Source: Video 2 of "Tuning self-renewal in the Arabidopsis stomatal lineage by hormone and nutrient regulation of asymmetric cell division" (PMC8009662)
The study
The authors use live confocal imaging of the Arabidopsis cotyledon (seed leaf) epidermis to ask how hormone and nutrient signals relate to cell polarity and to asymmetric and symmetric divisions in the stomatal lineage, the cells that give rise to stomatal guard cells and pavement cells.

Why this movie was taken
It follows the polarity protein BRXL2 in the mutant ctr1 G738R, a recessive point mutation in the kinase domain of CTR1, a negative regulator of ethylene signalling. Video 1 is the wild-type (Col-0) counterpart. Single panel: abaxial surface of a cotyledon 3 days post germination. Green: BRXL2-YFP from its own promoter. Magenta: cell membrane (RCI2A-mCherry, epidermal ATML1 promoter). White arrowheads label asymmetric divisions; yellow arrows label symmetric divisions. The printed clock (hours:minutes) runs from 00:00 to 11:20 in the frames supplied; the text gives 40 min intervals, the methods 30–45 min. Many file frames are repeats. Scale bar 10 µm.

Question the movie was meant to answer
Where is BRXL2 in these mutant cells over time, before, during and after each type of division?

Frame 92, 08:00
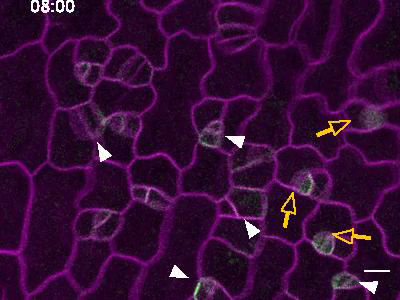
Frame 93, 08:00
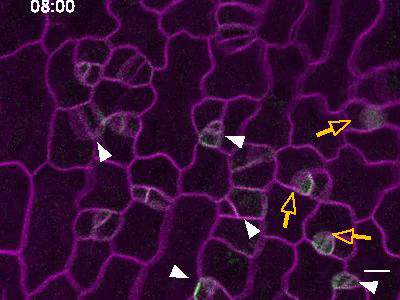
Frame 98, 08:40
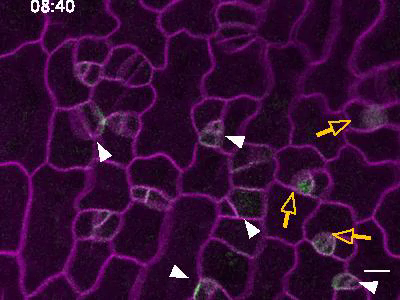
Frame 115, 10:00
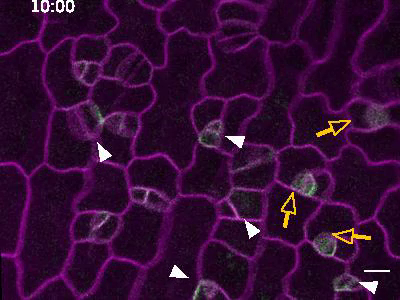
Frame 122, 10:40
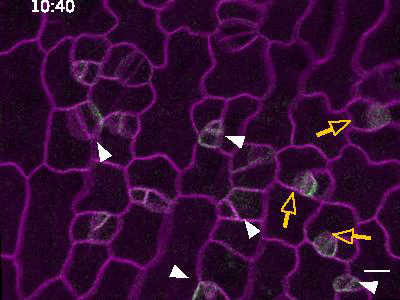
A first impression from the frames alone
A cell marked for symmetric division shows one-sided BRXL2 before and after a probable division, leaving unequal halves. Frames show BRXL2 along the curved boundary at 07:20-08:00, a compact internal patch at 08:40, then an internal membrane by 10:00 with a brighter cortical arc in one half to the end. Other work describes polarity proteins mainly in asymmetrically dividing cells, so a one-sided domain here is unexpected. Inference: a guard mother cell may keep polarity memory through mitosis, or the cell may have a mixed identity, perhaps favoured by excess ethylene signalling.

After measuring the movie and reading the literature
Uneven BRXL2 in one cell marked symmetric
In one of four leaf-surface cells marked as dividing equally (three in an ethylene-signalling mutant, one in wild type), a polarity protein is moderately uneven before and after division, stronger than in the other three but weaker than in clearly polarised cells, and one projected movie cannot say why.

No test here can tell which kind of division this was: the movie has no fate marker, no unprojected stack and no later stoma.

Stomata form when a guard mother cell divides equally. Earlier precursors divide unequally, and a BRXL2 crescent goes to one daughter. The paper says BRXL2 is depolarised in symmetrically dividing guard mother cells. The middle cell marked symmetric in the ctr1 movie looks different.

The sequence is there. The movie has 18 real time points. The wall facing the larger neighbour is brighter in BRXL2 from 06:40 to 11:20; at 08:40 the interior brightens and the arc dims with total signal unchanged; a new wall is faint at 09:20 and firm at 10:00.

How unusual is it? With one automatic measure, normalised to membrane, the middle cell's strong side over its opposite has a median of 1.65 (range 1.42-2.32). The other three marked symmetric cells have medians of 1.29 to 1.33, and two polarised control cells about 2.7. So it is 1 of 4 marked cells, and intermediate. The ranges overlap: the wild-type symmetric cell reaches 1.73 late. The gap is clearest before division, 1.68-2.00 against 1.12-1.29 in the two others whose division time can be read. A hand-placed line gave up to 3.3, which overstates it.

Two parts of the description are ordinary. Another mutant cell and the wild-type cell show an interior patch just before their wall. Unequal halves are not established, since one side is a tilted sheet and the wild-type cell reads similar projected widths soon after division.

The best reading, inferred at 0.38, is a weakly polarised division of asymmetric type, or of a precursor near the guard-mother-cell transition, with a symmetric arrow. The Methods used BRXL2 polarity to help decide division type, and asymmetric divisions give BRXL2 to one daughter. Against it, the cell is less polarised than the controls, and the arc sits in the narrower-looking half while wild-type crescents go to the larger. Tilt and ordinary unevenness are almost as likely (0.35), because depolarised cells already read 1.1-1.7. Polarity memory in a true guard mother cell is possible (0.18) but goes against reports of nonpolar reporters there.

Ethylene as a cause is untested: 1 of 3 mutant cells against 0 of 1 wild-type. The paper's figures show intermediate polarity in ctr1 cells as a population, but I found no comment on this cell.

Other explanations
1. Projection, tilt and focus, plus ordinary unevenness of a depolarised cell (0.35). For: depolarised cells read 1.1-1.7 by the same measure, so much of the middle cell's 1.65 is within that floor; the membrane channel is itself lopsided, sharp on the right and a sheet on the left; focus drifts; Col-0 and the bottom cell also become more uneven after division. Against: the tilted bottom and right cells stay at or below 1.54; the Col-0 cell is at 1.16-1.29 before division; the high side is stable in angle.

2. True guard mother cell with residual polarity through a symmetric division, the first reader's reading (0.18). For: the arrow; size about 26 px (10 um), like the Col-0 cell; new wall roughly parallel to the arc wall; moderate strength. Against: the source paper and PMC13342852 report nonpolar reporters in GMCs; no marker, no fate. Mixed identity cannot be separated from this or from the best explanation.

3. Arc belongs to the larger neighbour (0.09). For: two membranes are not resolved. Against: neighbour cytoplasm is dark (14-21 vs 45-80 green); arc dims as the interior brightens at 08:40. Green-red offsets (about 0 to -1 px) are not decisive, since Col-0 walls give -1.2 to +0.1.

Ethylene as cause: untested; 1 of 3 vs 0 of 1 says nothing about frequency.

The interior patch is ordinary: the bottom cell (05:20) and the Col-0 cell (04:40) show one just before their new wall. That it is a mitotic cytosolic pool is inferred.

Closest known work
Nearest: PMC8009662 (source, opened by passages): same reporter and mutant; reports depolarised BRXL2 in symmetric divisions and a continuum of polarity indices in ctr1. Left as new: one moderately uneven cell that carries a symmetric arrow.
PMC10328556 (opened, passages): all ACDs give the BRXL2 crescent to one daughter; same inheritance, different division type.
PMC8512303 (opened, passages): wild-type meristemoids are half the SLGC area; BASL-post plants have 'reversed' divisions with the crescent in the smaller cell, which takes SLGC fate. Similar to an arc in a narrower half, in another genotype.
PMC13342852 (opened, passages): BASL/BRXf reporters persistent but nonpolar in GMCs.
PMC10016323 (opened, search terms only): no polarity passage found outside the references.
PMC6363092 (not opened, abstract opening): ACC is required for GMC symmetric division.

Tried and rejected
Radial tracing used wrong centres for two cells; hand ellipses misfitted tilted cells and one control; neither set is used. The hand-placed line (1.7-3.3) overstates the effect and was replaced by the common rim measure. One further crescent cell gave no mask in a check because the position was wrong; it is not counted. My first draft's 'about two-fold, separate from the other cells' was narrowed after a check. Searches found no report of this case.

